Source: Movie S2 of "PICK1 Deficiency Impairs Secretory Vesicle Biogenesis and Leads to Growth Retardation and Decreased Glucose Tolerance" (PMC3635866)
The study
The authors ask what PICK1, a protein with a membrane-binding BAR domain, does in cells that store and secrete peptide hormones, using flies, mice and cultured cells. Here they film living GH1 cells, a growth-hormone-secreting pituitary cell line.

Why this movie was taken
It is one of a set comparing versions of the PICK1 BAR domain. The cell expresses YFP-PICK1 BAR V121E-L125E (yellow): PICK1 without its N-terminal PDZ domain, which relieves autoinhibition, and with two negative charges put into the hydrophobic face of a putative N-terminal helix. It also expresses GalT-Cerulean (cyan/blue), a Golgi marker. Single panel, live confocal imaging at about 35 °C, the two channels switched after every scanned line; images smoothed with a mean filter. 100 frames, about 3 s apart, about 5 min in total; field about 24 × 24 µm. No clock or scale bar is visible in the first and last frames.

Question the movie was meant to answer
Where is the mutant BAR domain in the cell relative to the Golgi marker, and how does its signal behave over time?

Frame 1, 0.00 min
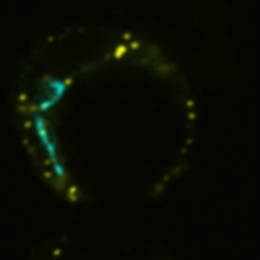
GH1 cells make growth hormone in the endoplasmic reticulum, pass it through the Golgi, and pack it at the trans-Golgi network into immature granules that bud off, mature and wait for a signal to fuse with the plasma membrane. Budding requires sharply curved membrane. BAR domains are crescent-shaped dimers that bind such membrane, and many are helped by an amphipathic helix whose hydrophobic face wedges into the bilayer. Here PICK1's BAR domain is freed from autoinhibition, but V121E-L125E puts charges on that face, which should weaken insertion. The experiment tests whether the domain still finds vesicular membranes, and whether these associate with or leave the Golgi.

At the start, GalT-Cerulean outlines an elongated Golgi, seen as two segments, beside a large unlabelled space that is probably the nucleus, with cytoplasm squeezed into a rim around it. The mutant BAR domain is already concentrated in discrete puncta along this rim, against little diffuse signal, so the substitutions have not left it simply cytosolic. Most puncta are separate from the Golgi; a few touch its ends, and one overlaps the lower segment. The brightest cluster lies well away from it. The puncta are probably vesicles or granules, but protein aggregates are possible, and one frame cannot show where they formed.

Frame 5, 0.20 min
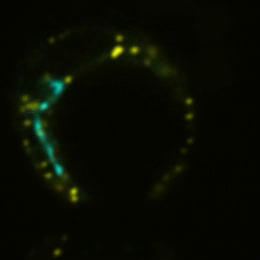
Over these 12 seconds the mutant BAR domain stays on the same discrete carriers, which mostly jiggle in place. Most puncta around the rim shift by only a few tenths of a micrometre; the largest clear move, by a small punctum beside the brightest cluster, is about 0.7 µm, or roughly 0.06 µm/s. Motor-driven vesicles in other cells typically run near 1 µm/s, so these are probably tethered, crowded or held in cortical actin, as stored granules often are. Slow movement alone would also fit aggregates.

At the Golgi, the punctum at the upper segment's tip stays attached throughout, and the one overlapping the lower segment persists, suggesting real contact rather than chance passing. The liveliest spot is the gap between the segments, where BAR-positive material brightens and lengthens against the end of the upper one. Neighbouring puncta converging or entering the focal plane could explain this; no bud is seen separating. The upper segment's middle loses GalT signal, probably because the ribbon tilts out of focus or thins.

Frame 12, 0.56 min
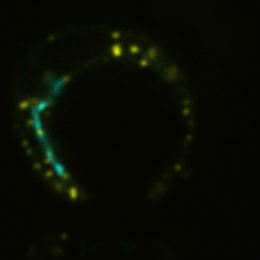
The mutant BAR domain keeps its hold on particular Golgi sites over these 21 seconds, and no BAR-positive carrier is clearly seen budding off. The punctum embedded in the lower segment keeps its position along the ribbon and stands out more sharply, which favours a stable BAR-rich patch or docked vesicle. At the upper tip, the attached punctum and the GalT signal dim together while the lower Golgi stays bright, so both are probably tilting out of focus as one unit rather than bleaching. GalT signal now bridges the gap, so the two "segments" are probably one bent ribbon.

Beside that bend, several BAR puncta give way to one compact, brighter punctum about 0.9 µm from the nearest GalT edge, as the material touching the ribbon weakens. Clustering, fusion or outward movement could explain this. Elsewhere carriers still mostly jiggle: near the brightest cluster, one punctum fades and returns in place, probably by moving through the focal plane.

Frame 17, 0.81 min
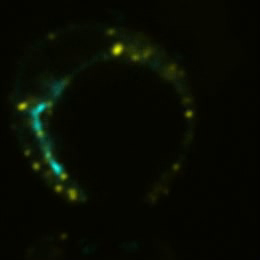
The mutant BAR domain keeps its association with the Golgi, but individual sites now prove unequal. Over these 15 seconds the punctum embedded in the lower ribbon barely moves, supporting a stable patch or docked vesicle. Just below it, a BAR spot beside the ribbon comes to overlap the GalT signal, and puncta grow clearer at the lower tip and at the inner end of the bend. These brighten roughly in place, so focus change or local accumulation fits better than arrival from afar. The upper-tip punctum instead fades to a smear while much of the nearby GalT remains, so tilting of the whole unit no longer explains it well. No carrier is seen budding off.

Away from the Golgi, the brightest punctum holds steady while its neighbours lose definition within seconds. They are probably mobile carriers shifting through the focal plane; selective dimming argues against bleaching, but release of the BAR domain cannot be excluded.

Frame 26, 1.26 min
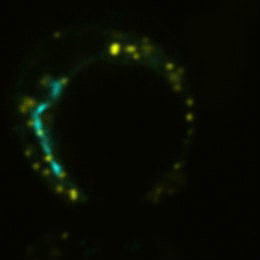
The mutant BAR domain stays on discrete carriers and persistent Golgi sites over these 27 seconds, and changes that looked like loss or fusion now look reversible. At the upper tip, the faded punctum returns in place as the adjoining GalT signal sharpens; this revives focus drift of the two as one unit, which I discounted too quickly. The embedded punctum still holds its position, and the spot below it is now a distinct punctum at a thin part of the ribbon. The puncta at the inner end of the bend fade.

Outside the bend, the compact bright punctum holds for most of the interval, then within about 9 seconds gives way to a looser, dimmer cluster against the Golgi. That favours grouped vesicles over complete fusion, though others may have entered focus. In the brightest cluster, carriers reappear and a bright blob resolves into separate puncta, making lasting BAR release less likely. Still no bud is seen leaving the ribbon.

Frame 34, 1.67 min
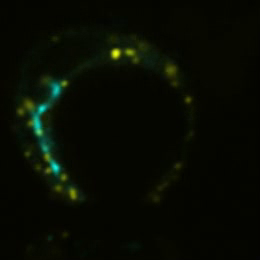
The mutant BAR domain stays on persistent Golgi sites while carriers regroup elsewhere. Over these 25 seconds the embedded, lower-ribbon and upper-tip puncta remain with the GalT signal, and a clearer bridge at the bend supports a single ribbon. At the lower tip, a touching punctum now sits just apart from the GalT end. It moved only about 0.3 µm and the GalT edge also drew back, so this is at most a candidate detachment, not a visible budding event.

On the rim opposite the Golgi, one carrier moves about 0.7 µm along the rim toward its neighbour over 12 seconds, closing to about 0.95 µm, then fades over the next 6 to 9 seconds while still about 1.2 µm away. It therefore probably left the focal plane, and did not visibly dock or fuse with that neighbour. Nearby puncta draw together into a broad blob, probably a crowded group. The brightest cluster shifts toward the nucleus together with other upper-rim puncta, suggesting slight cell movement rather than independent transport.

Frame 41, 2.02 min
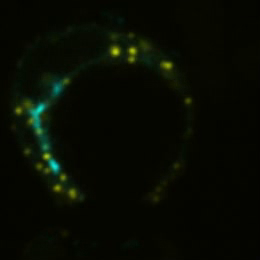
The mutant BAR domain remains on the same Golgi sites, and the possible detachment at the lower tip has not progressed: over these 21 seconds that punctum stays just beyond the GalT end at an unchanged distance, so it looks docked or tethered rather than leaving. The embedded punctum also keeps its place, and the one at the thin part of the ribbon becomes sharper. The upper Golgi arm dims while the bend stays bright, and its tip punctum dims with it, again fitting drift of that arm from focus.

Beside the brightest punctum, two carriers rearrange, overlap at about 1.8 min, then separate again. They are therefore probably distinct vesicles that touch or pass without fusing. Farther along the rim, a diffuse group drifts about 0.6 µm toward this cluster and, within the last 3 seconds, looks brighter and more compact. Carriers entering focus or crowding together would explain this better than sudden BAR recruitment.

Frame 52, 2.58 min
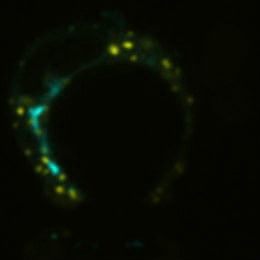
The mutant BAR domain stays on its Golgi sites and carriers over these 33 seconds, with still no bud seen leaving the ribbon. The punctum just beyond the lower GalT end keeps its distance. GalT signal now overlaps a BAR punctum farther along the rim, so the ribbon, or a Golgi fragment, probably extends there; this further weakens the detachment reading. BAR signal also returns at the inner end of the bend.

Beyond these lower-rim puncta the cell begins to push out: faint, even BAR signal, without puncta, extends a few tenths of a micrometre past the earlier cell edge. It probably marks soluble BAR domain in a small bulge.

At about 2.2 min the upper arm, its tip punctum and the distant brightest punctum dim together. The brightest punctum then recovers, the arm and tip only partly. Such coordinated change points to focus drift, not BAR release.

Next to the brightest punctum, the same two carriers blur together at 2.3 min, then finish about 1.4 µm apart, again favouring contact without fusion. The group that had compacted loosens, and a punctum appears beyond it within 3 seconds. Entry into focus is likely, although a fast run from the group is possible.

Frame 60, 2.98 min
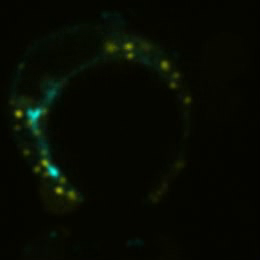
The cell pushes out a rounded lobe at the lower rim over these 24 seconds: its front advances by roughly 0.8 µm and faint, even BAR signal fills it. No punctum and almost no GalT enters, so it resembles a bleb, in which membrane lifts off the cortex and fills with fluid cytoplasm. The signal inside is only a few percent of the brightest puncta, which makes it a useful readout of how small the soluble pool of mutant BAR domain is. A lamella tilting into focus could look similar.

At the Golgi no bud is seen leaving. The embedded punctum and the one beyond the bright lower ribbon shift 0.1–0.3 µm with the GalT signal, but the opposite rim moves the same way, so slight displacement of the whole cell explains much of this. Farther along the rim, the GalT overlap with a BAR punctum fades, so a Golgi piece passing through focus is as likely as a ribbon extension.

The distant brightest punctum dims and broadens from about 2.7 min while its neighbour stays bright. Moving out of focus best explains this, since its signal recovered before, though BAR release is possible. The two carriers beside it stay over 1 µm apart until the last 3 seconds, then close to about 0.9 µm.

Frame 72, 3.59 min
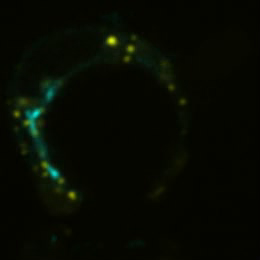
The mutant BAR domain stays on its carriers over these 36 seconds, while the lobe at the lower rim reaches its full size at about 3.2 min and then begins to recede slightly. It still holds only faint, even BAR signal and no puncta, so carriers do not enter it.

After staying blurred until about 3.3 min, the brightest punctum sharpens about 0.4 µm nearer the cell edge and is compact and very bright by the end. This is probably the same body returning to focus, which would make the BAR release I left open unlikely, although another carrier could have taken its place.

In the last 6 seconds, this punctum brightens as the upper GalT arm and the BAR signal around its tip sharpen, while a carrier at the lower rim and a group on the rim opposite the Golgi fade. Such opposite changes, far apart, suggest a slight cell tilt or focus shift exposing carriers at different depths, rather than simultaneous secretion.

At the Golgi, the embedded punctum and the one beyond the lower ribbon persist, and a BAR punctum becomes distinct on the outer side of the bend. Local accumulation is possible, but no bud separates. The two carriers beside the brightest punctum finish about 1 µm apart, again without evidence of fusion.

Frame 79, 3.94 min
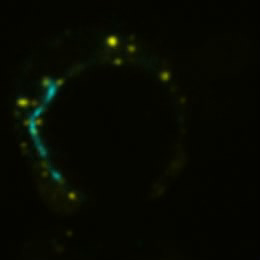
The mutant BAR domain now sits on several distinct sites flanking one continuous Golgi ribbon, still with no bud seen leaving. GalT signal joins the upper arm to the bend, supporting the single-ribbon reading. BAR puncta sharpen on both sides of the arm's tip, where a pair was also seen when this arm was last in focus around 1.5 min, and on both sides of the bend, where they hold place for over 10 seconds. They are probably docked vesicles or stable patches. The embedded punctum, now just below the bend, is still on the ribbon and has been carried along with it. Meanwhile the lower GalT end and its adjoining puncta dim, probably because the upper Golgi comes into focus as the lower part leaves it.

Outside the bend and on the opposite rim, diffuse BAR groups give way to compact puncta by about 3.74 min. Both dim at 3.89 min and recover within 3 seconds, favouring focus changes over fusion or BAR recruitment. Of the two carriers beside the brightest punctum, the one nearer the nucleus dims in place while a third appears about 1 µm to its side, against the nucleus. Both are visible together at 3.74 min, so this is a new carrier entering focus, not a jump.

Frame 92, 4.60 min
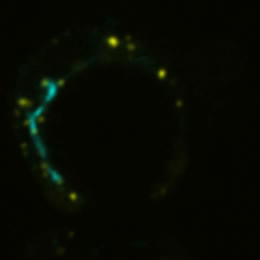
The mutant BAR domain stays bound at its Golgi sites over these 40 seconds, and still no bud is seen leaving. The paired puncta flanking the upper arm's tip and the bend all persist, as does the one just below the bend, making docked vesicles or stable patches likelier than passing carriers. Only the inner bend punctum shifts, about 0.3 µm outward at the end, too little to call departure. The lower GalT end brightens slightly while the upper arm stays bright, so the simple tilt I proposed cannot explain everything; local ribbon reshaping may contribute.

Below the Golgi the cell draws its lobe back in: the area filled with faint BAR signal shrinks by about a third. Growth within a minute and slower withdrawal fit a bleb, which in other cells expands over 10–30 seconds and retracts over 1–2 minutes as a new actin cortex contracts (PMC4632591), though actin is not labelled here.

Outside the bend, a faint carrier closes about 0.5 µm on the compact bright one until they blur together. The pair dims rather than brightens, favouring contact near the focal limit over fusion.

On the nuclear side of the brightest punctum, a carrier moves about 0.5 µm, then vanishes within 6 seconds. Focus exit is likeliest; its position away from the cell edge argues against secretion.

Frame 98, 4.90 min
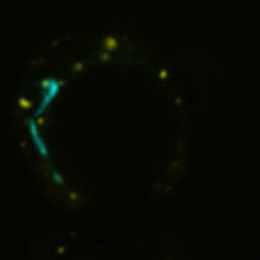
The mutant BAR domain stays on discrete carriers and Golgi-flanking sites. Little changes for about 12 seconds; then, over the last 6, signals change together around the cell. The brightest punctum dims and broadens and its two neighbours fade, while diffuse BAR signal between it and the upper Golgi arm sharpens in place into two puncta. One lies on its nuclear side, where a carrier recently vanished, supporting focus exit over secretion there.

The ribbon probably shifts through focus too: GalT sharpens along the upper arm and below the bend, thins at the bend, and dims at the lower end with its adjoining puncta. The new gap need not mean scission. The outer tip punctum and inner bend punctum persist, whereas their partners fade without visibly departing.

Outside the bend, the blurred carrier pair sharpens into one elongated, brighter body. Its earlier dimming therefore says little against fusion, although two touching vesicles remain plausible. After nearly 5 minutes, the mutant still shows no general dispersal, and no bud is seen leaving the Golgi.

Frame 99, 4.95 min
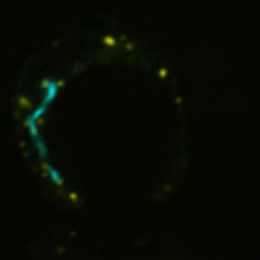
The mutant BAR domain nears the end of the movie still on its carriers and Golgi-flanking sites, and most of the last coordinated change reverses within 3 seconds. The brightest punctum sharpens and its two neighbours reappear, while the two puncta between it and the upper Golgi arm blur away. So rapid a swap in the same places fits a cell or focus shift, not BAR exchange or secretion.

GalT signal again joins the arms at the bend, so the gap was not scission. The partners flanking the tip and bend return, and puncta reappear around the brightened lower GalT end, probably docked vesicles or stable patches that had left focus. Outside the bend, the elongated body dims and broadens, leaving fusion unresolved.

Over 5 minutes, the charged substitutions neither disperse the BAR domain nor abolish its Golgi association. They may weaken it: in the companion movie of the unmutated BAR domain, a larger share of the signal lies over GalT, and its puncta move and turn over faster. That is one cell each, so it is a hint about the helix, not a measurement of it. No budding is clearly visible here, but focus shifts could hide it, and aggregates remain possible.

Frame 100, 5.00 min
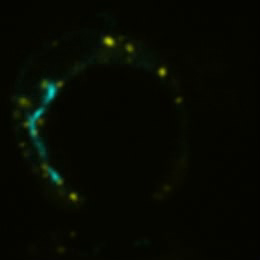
The mutant BAR domain stays on the same carriers and Golgi sites in these last 3 seconds; nothing visibly buds, fuses or disperses. The puncta flanking the upper arm's tip and the bend, the one overlapping the ribbon just below it, and those around the lower GalT end all hold position to within about 0.2 µm. This persistence again suggests docked vesicles or stable patches rather than passing carriers, though immobile aggregates would look similar.

The GalT bridge between the upper arm and the bend thins slightly. Since it thinned and recovered moments ago, this is probably focus flicker rather than scission. Beside the brightest punctum, one neighbour brightens as the other fades, without a clear transfer between them, so small depth changes explain this better than BAR exchange. The elongated body outside the bend stays blurred, leaving its possible fusion unresolved.

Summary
GH1 cells pack growth hormone into granules that bud from the trans-Golgi network, a step needing curved membrane that BAR domains can bind. In this movie the PICK1 BAR domain, with charges placed in its putative helix, stays on discrete puncta, with little diffuse signal, for 5 minutes. From 0.00 min these dot the cytoplasmic rim and touch or overlap the GalT-marked Golgi, whose apparent segments prove to be probably one bent ribbon (bridged by 0.56 min). Most puncta jiggle or shift by less than a micrometre, as confined vesicles or granules might, although aggregates are not excluded. One punctum stays embedded in the ribbon for the whole movie, carried about 0.8 µm with it as the cell shifts. A pair flanks the upper tip at 0.00, 1.5 and from 3.9 min, whenever that arm is in focus. Most coordinated brightening and fading (2.2, 3.5 and 4.9 min) points to focus shifts. At the lower rim the cell pushes out a bleb-like lobe from about 2.3 min, largest near 3.2 min and mostly withdrawn by 5 min; it holds faint diffuse BAR signal but no puncta. No budding, fusion or secretion is clearly seen.

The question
The movie answers largely. Most mutant BAR puncta are separate from GalT, and a smaller set lies beside, at the ends of, or overlapping the Golgi (0.00, 1.26, 2.58, 4.60 and 5.00 min). About a fifth of the puncta overlap GalT, and 10–20% of the BAR signal does, depending on where the Golgi edge is drawn. In the companion movie of the unmutated BAR domain, about a third of the puncta and 40–55% of the signal overlap GalT. Over time the mutant's Golgi sites are long-lived and its peripheral puncta slow: about 1% of 3-second steps exceed 0.4 µm, against 6–11% for the unmutated domain, whose puncta also appear and disappear more often. So the mutation probably leaves puncta formation intact but weakens Golgi concentration and dynamics. This rests on one cell each, and the control's Golgi is larger and brighter. Whether any carrier forms at or leaves the Golgi is unresolved; the candidate detachment at 1.67 min never progressed. In later work from another cell type this mutant is described as fission-incompetent and gave larger insulin granules (PMC8884907).

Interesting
1. BAR puncta occupy lasting sites on and beside the Golgi (one for all 5 minutes). These could be immature granules docked, or not cut free, at trans-Golgi exits. Persistence is fairly certain, identity is not. Imaging a trans-Golgi marker and growth hormone in fast 3D, with photobleaching to measure exchange, would separate granules, patches and aggregates.

2. The lobe at the lower rim (2.3–5.0 min) behaves like a bleb: quick growth, slower withdrawal, no carriers inside. Its faint signal shows that a small soluble BAR pool exists, only a few percent of the brightest puncta. Membrane and actin markers would distinguish a bleb from a lamella entering focus.

3. The rim opposite the Golgi has 8–10 puncta early but about 3 after 3.9 min. That rim and the Golgi shift 0.6–0.8 µm in the same direction, so the whole cell moved; focus drift or bleaching is likeliest, redistribution or secretion possible. Volume imaging with a pH-sensitive granule cargo would test this.

4. Faint GalT signal continues from the upper Golgi tip around the nuclear edge and onto the opposite rim. This favours overexpressed GalT in the nuclear envelope or ER over a thin Golgi tubule; an ER marker and endogenously tagged GalT would confirm it.

